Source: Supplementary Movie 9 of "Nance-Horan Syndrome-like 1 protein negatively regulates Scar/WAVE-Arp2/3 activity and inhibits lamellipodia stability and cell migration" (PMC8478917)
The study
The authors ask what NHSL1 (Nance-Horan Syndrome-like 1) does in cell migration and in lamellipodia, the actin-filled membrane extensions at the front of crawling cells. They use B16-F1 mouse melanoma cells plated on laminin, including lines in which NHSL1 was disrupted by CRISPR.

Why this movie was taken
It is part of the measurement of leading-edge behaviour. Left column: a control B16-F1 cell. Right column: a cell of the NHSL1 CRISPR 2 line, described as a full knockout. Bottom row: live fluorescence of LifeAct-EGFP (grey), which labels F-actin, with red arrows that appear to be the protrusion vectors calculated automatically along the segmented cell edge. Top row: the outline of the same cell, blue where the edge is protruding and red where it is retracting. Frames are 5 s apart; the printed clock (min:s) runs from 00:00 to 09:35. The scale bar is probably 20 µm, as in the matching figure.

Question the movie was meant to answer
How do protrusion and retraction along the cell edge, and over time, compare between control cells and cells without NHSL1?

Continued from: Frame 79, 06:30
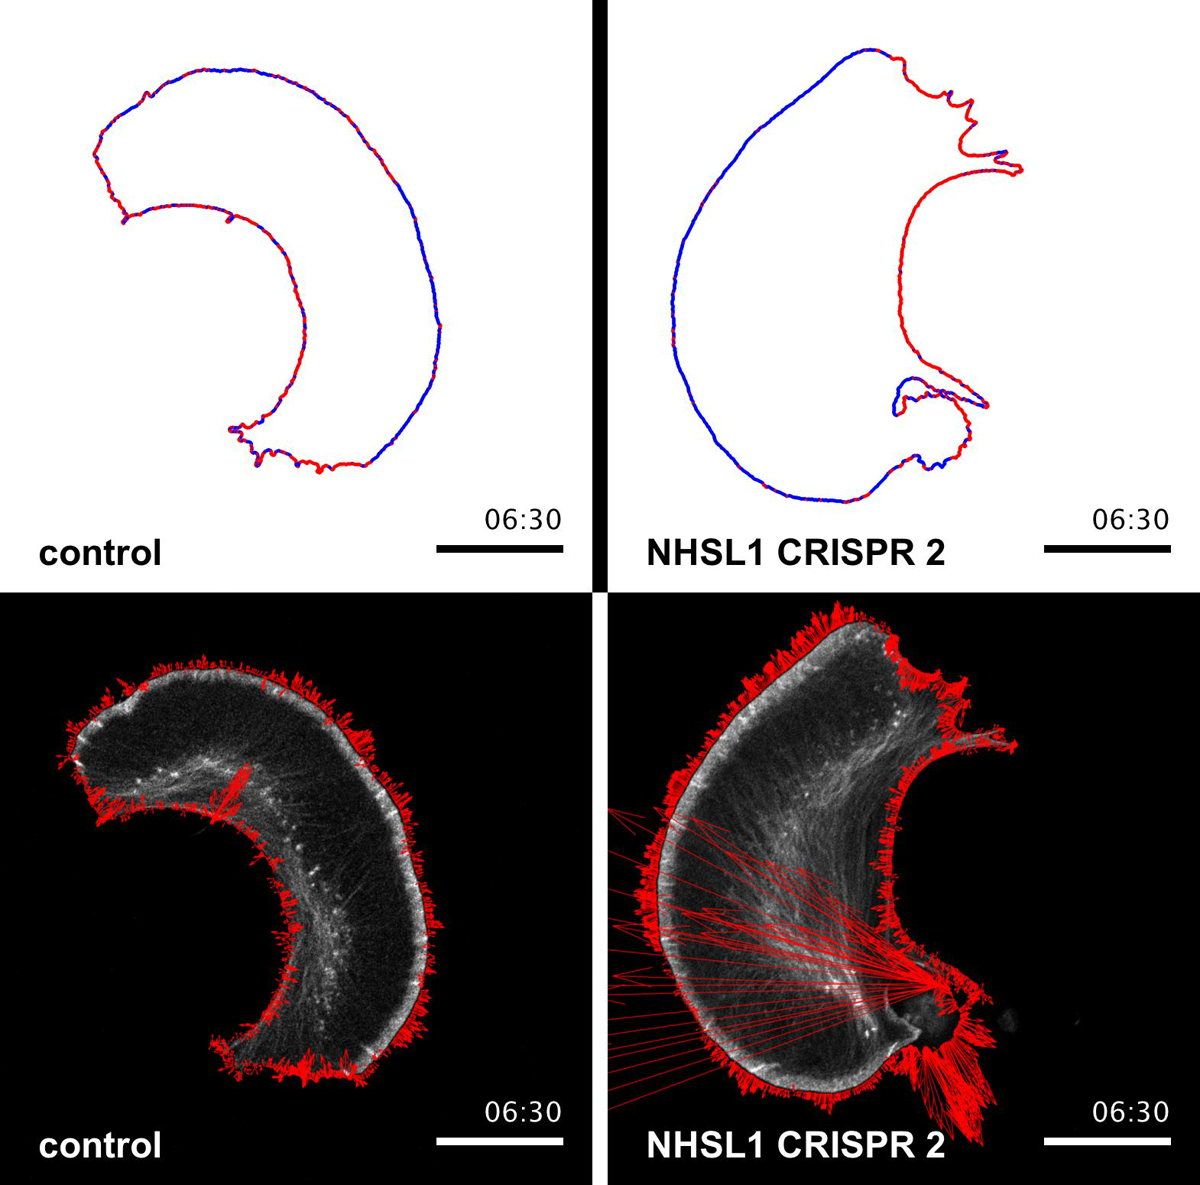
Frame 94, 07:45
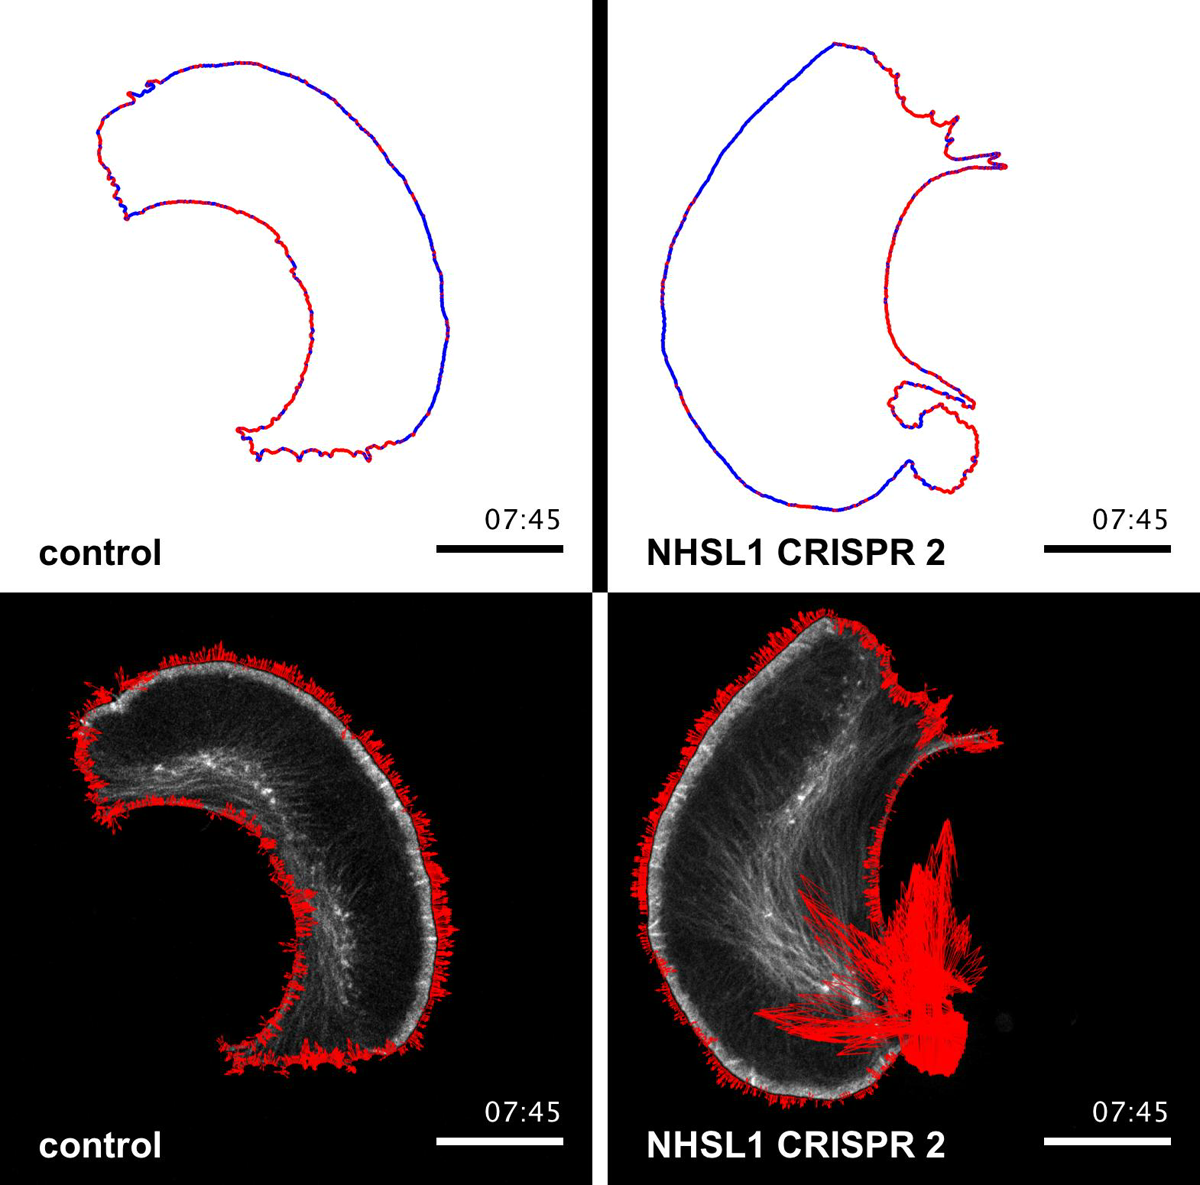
Both cells keep crawling, and the knockout's lead over these 75 s lies mainly in its upper arc, which gains about 2 µm against roughly 0.8 to 1.1 µm in the control's. The leading edges are closer, about 1.5 and 1.3 µm. The rears follow by about 2 and 1 µm, so both cell bodies translocate. Brief stalls still dot both fronts, fewer in the knockout.

The control's loss of front at its lower end quickens. Its lower edge is drawn in by up to nearly 3 µm, leaving small arcs between points probably held by residual laminin adhesions, and the retracting zone creeps several micrometres up the front. Shrinkage of the front from one end is therefore not special to cells without NHSL1. The knockout's upper corner sharpens as its flank recedes, with flank tip and tail stub each shortening by about 2 µm. Brighter, tighter bundles in its upper arm fit myosin compaction.

The oval remnant of the tail stays behind as the stub withdraws, with no LifeAct visible between them, so the tail has probably separated. The remnant shrinks and dims, as a piece cut off from the cell would. The giant vectors follow changing segmentation around the loose fragment.

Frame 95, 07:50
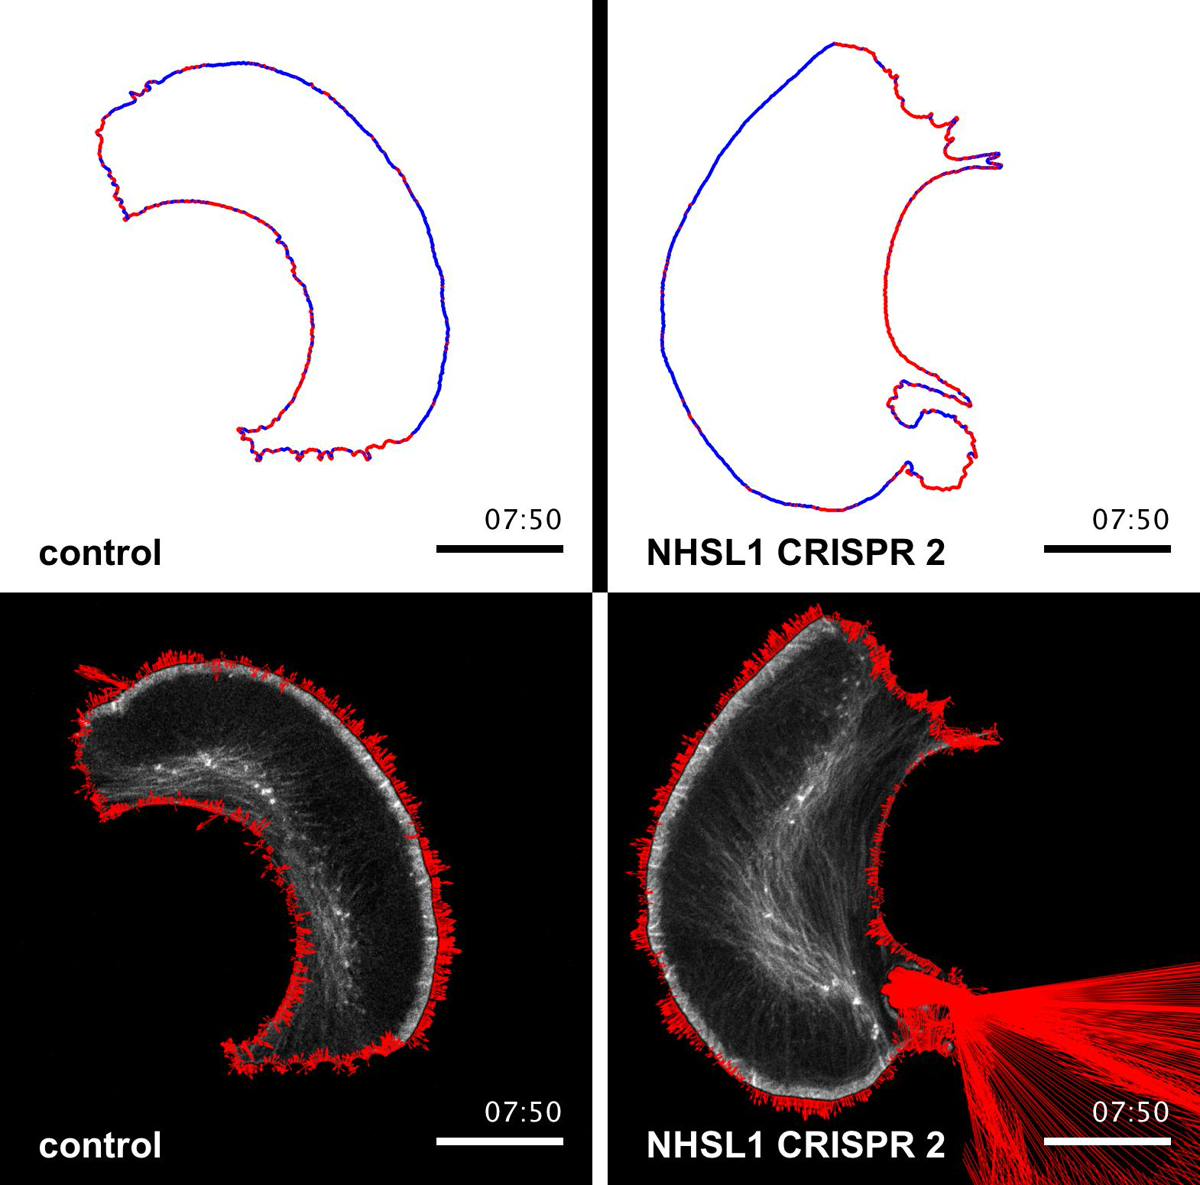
Both cells hold the same crawling state, their fronts gaining only about 0.2 µm or less in these 5 s. The control's front has mostly switched to protrusion, with fewer short retractions along its upper arc, so it briefly looks nearly as steady as the knockout's. The knockout's leading edge and upper arc still protrude almost unbroken, while its lowest stretch shows short retractions, probably local stalls or detection noise.

The knockout's tail and flank tips each draw in by roughly 0.5 to 0.8 µm, continuing their slow retreat, probably as laminin adhesions yield to contraction. With the vectors off the cell body, LifeAct shows its fan of bundles running into a row of bright foci at the lower flank, beside the round body. These could be actin compacted by myosin or bundle ends at adhesions; F-actin alone cannot tell.

The giant vectors reaching far outside the cell are edge mismatches around the round body, which itself barely moves.

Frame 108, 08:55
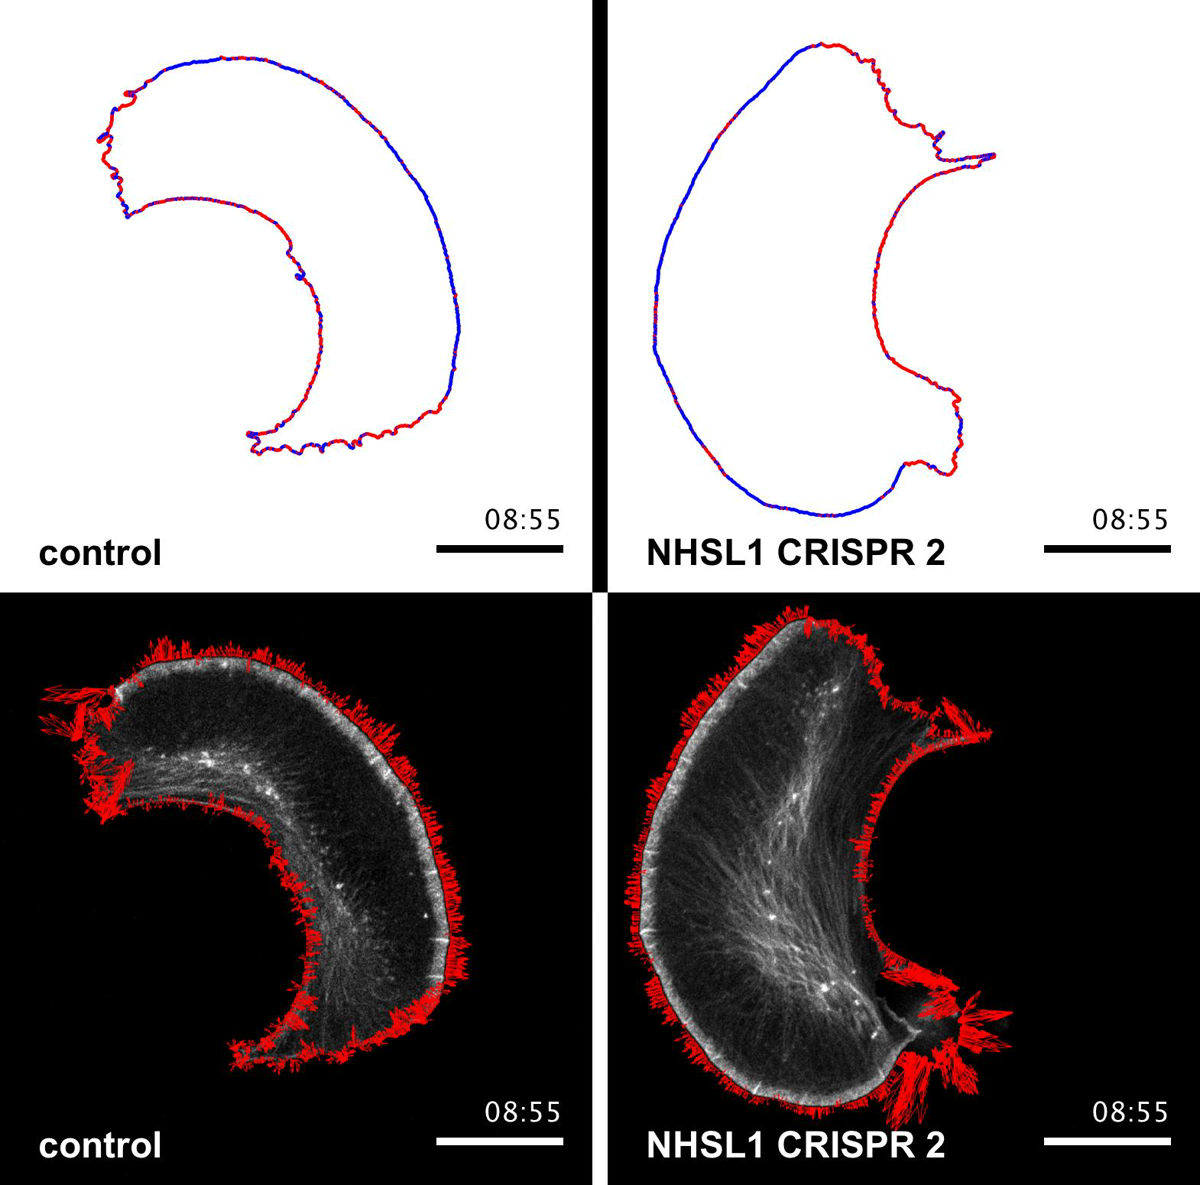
Both cells keep translocating, but over these 65 s the control no longer lags. Its leading edge gains about 1.5 to 1.7 µm and its rear follows by roughly 1.3 µm, while the knockout's leading edge gains only about 1.1 µm. The knockout's upper arc still moves fastest, by about 1.8 µm, and its rear follows by about 1.6 µm. This weakens my case for generally faster protrusion in the knockout; neither front is completely steady.

Retraction keeps narrowing the control's front from its lower end, drawn in by up to about 2.5 µm beside a sharper corner, and its upper flank also recedes slightly. Local contraction and yielding adhesions probably outpace actin assembly there. The knockout's flank tip shortens by about 1 µm.

The knockout has not grown a broad lobe beside its tail: from 08:10 its outline runs across the fragment and so encloses the bay between tail base and lower flank. LifeAct inside the bay remains at background level, bordered by the cell's own F-actin rim. The bay narrows as the tail stub shortens, and the stub withdraws farther from the remnant it left behind.

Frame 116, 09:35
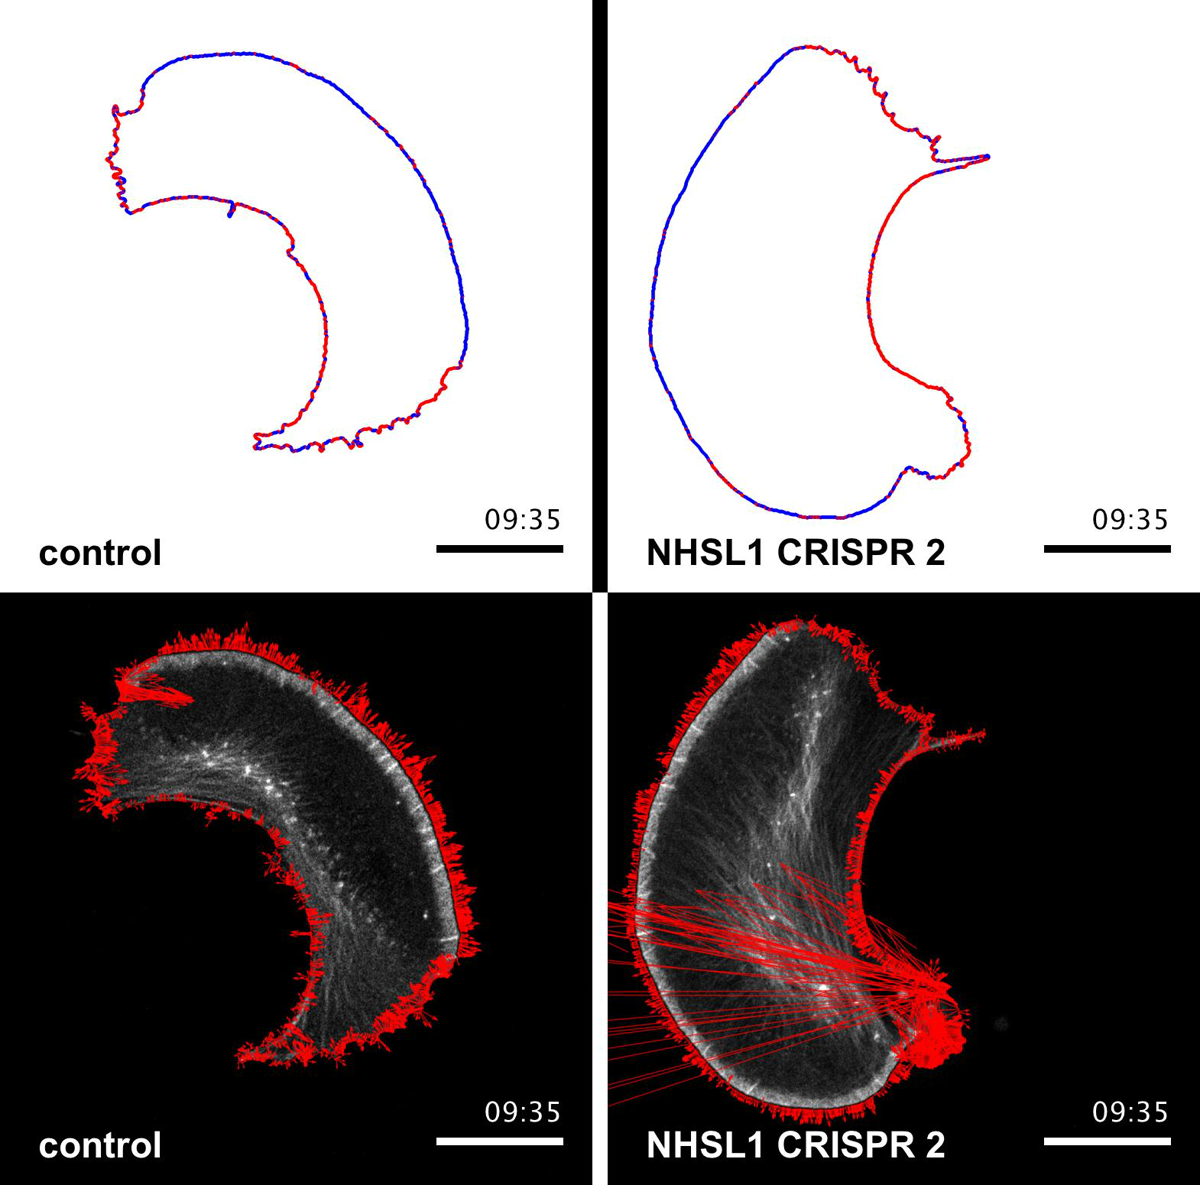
Both cells keep crawling to the end, and the control's leading edge now outpaces the knockout's. It gains about 1.1 µm and its rear follows by roughly 0.7 µm, while the knockout's front gains about 0.6 to 0.9 µm and its rear about 0.8 µm. Both fronts protrude with only brief stalls.

The control's front is now narrowing from both ends. Retraction climbs several micrometres up its lower end, leaving a stepped corner, and its upper flank is drawn in by up to 2 to 3 µm, almost all after 09:10, probably as laminin adhesions yield to contraction. The knockout's front meanwhile keeps losing a little of its upper end.

The bay beside the knockout's tail shows a bright LifeAct-positive speck, probably loose material from the fragment closing it. The oval tail remnant, now round and about 2.5 µm across, lies alone where the tail end was, well clear of the cell. The giant vectors are mismatches around the fragment.

Overall, the knockout's protrusion was steadier and, until late in the movie, faster. Lamellipodia thus persist without NHSL1, and NHSL1 may restrain protrusion, but one cell of each kind cannot establish that.

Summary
Both melanoma cells crawl throughout. Branched actin assembly probably drives each lamellipodium, marked by a dense LifeAct band, while the concave rear retracts, probably by myosin contraction. From 00:00 to 06:10 the persistently protruding part of the front advances about 8.5 µm in the NHSL1 knockout and 4.5 µm in the control (assuming a 20 µm bar); from 06:10 to 09:35 it advances about 4 µm in both. The rears move about 14 and 11 µm overall, so the cell bodies translocate rather than only spread. The control's tail is drawn in by 01:15. The knockout's tail instead thins to a narrow neck from about 02:30; its distal end rounds up from about 03:55 and is left behind as the stub withdraws. The knockout's upper flank recedes strongly from about 03:35, shortening its front; the control's front narrows from its lower end from about 04:00, faster after 06:30, and from its upper end after 09:10. Giant vectors are outline mismatches, especially around a loose fragment that drifts into the bay beside the knockout's tail.

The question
The movie answers it partly. Both cells protrude at the front and retract at the rear and flanks, but the knockout's front is interrupted less: on average about 12% of its edge is retracting at a given moment, against about 24% of the control's, and its share is lower in nearly nine of ten frames. The gap narrows late (about 11 against 27% before 06:10, 13 against 19% after). The knockout's front advances at about 1.4 µm/min until 06:10, nearly twice the control's 0.7, then at about 1.2 against 1.1; at the leading edge alone the control becomes faster (about 1.4 against 1.1). Steadier protrusion is therefore better supported than consistently greater speed. Another control cell, in Supplementary Movie 10, has about 15% of its front retracting and advances at 1.3 to 1.5 µm/min, so variation between cells could explain much of this difference. NHSL1 may limit protrusion persistence and is not needed to form a lamellipodium. In human breast cells, depleting NHSL1 promotes migration persistence (PMC10272187), but in zebrafish mesoderm reducing Nhsl1b shortens protrusion lifetime (PMC11871229), so its effect may depend on cell type.

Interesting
1. The control's leading edge speeds up, from about 0.4 µm/min at first to about 1.5 at the end, while its front narrows from about 04:00. A shorter front might concentrate actin regulators or face less membrane tension. Low confidence: the knockout's front also narrows without speeding up. Relating front length, edge speed and WAVE or Arp2/3 density in many cells, with tension measurements, would test it.

2. Both fronts shrink from their ends, where retracting, scalloped membrane meets lamellipodium at a sharp corner; the control in Supplementary Movie 10 does the same, so NHSL1 loss is not needed. The event is clear; the cause, contraction pulling against unevenly releasing laminin adhesions, is moderately likely. Paxillin and myosin imaging, with local blebbistatin inactivation, would test it.

3. The two tails end differently: the control's is drawn in, the knockout's pinches and leaves its end behind. Stronger adhesion of the distal tail or a thinner neck could explain this. The remnant is clear, a link to NHSL1 very uncertain, since a drifting fragment also settles beside that tail. Scoring tail release against tail severing in many cells, with paxillin and membrane labels, would test it.

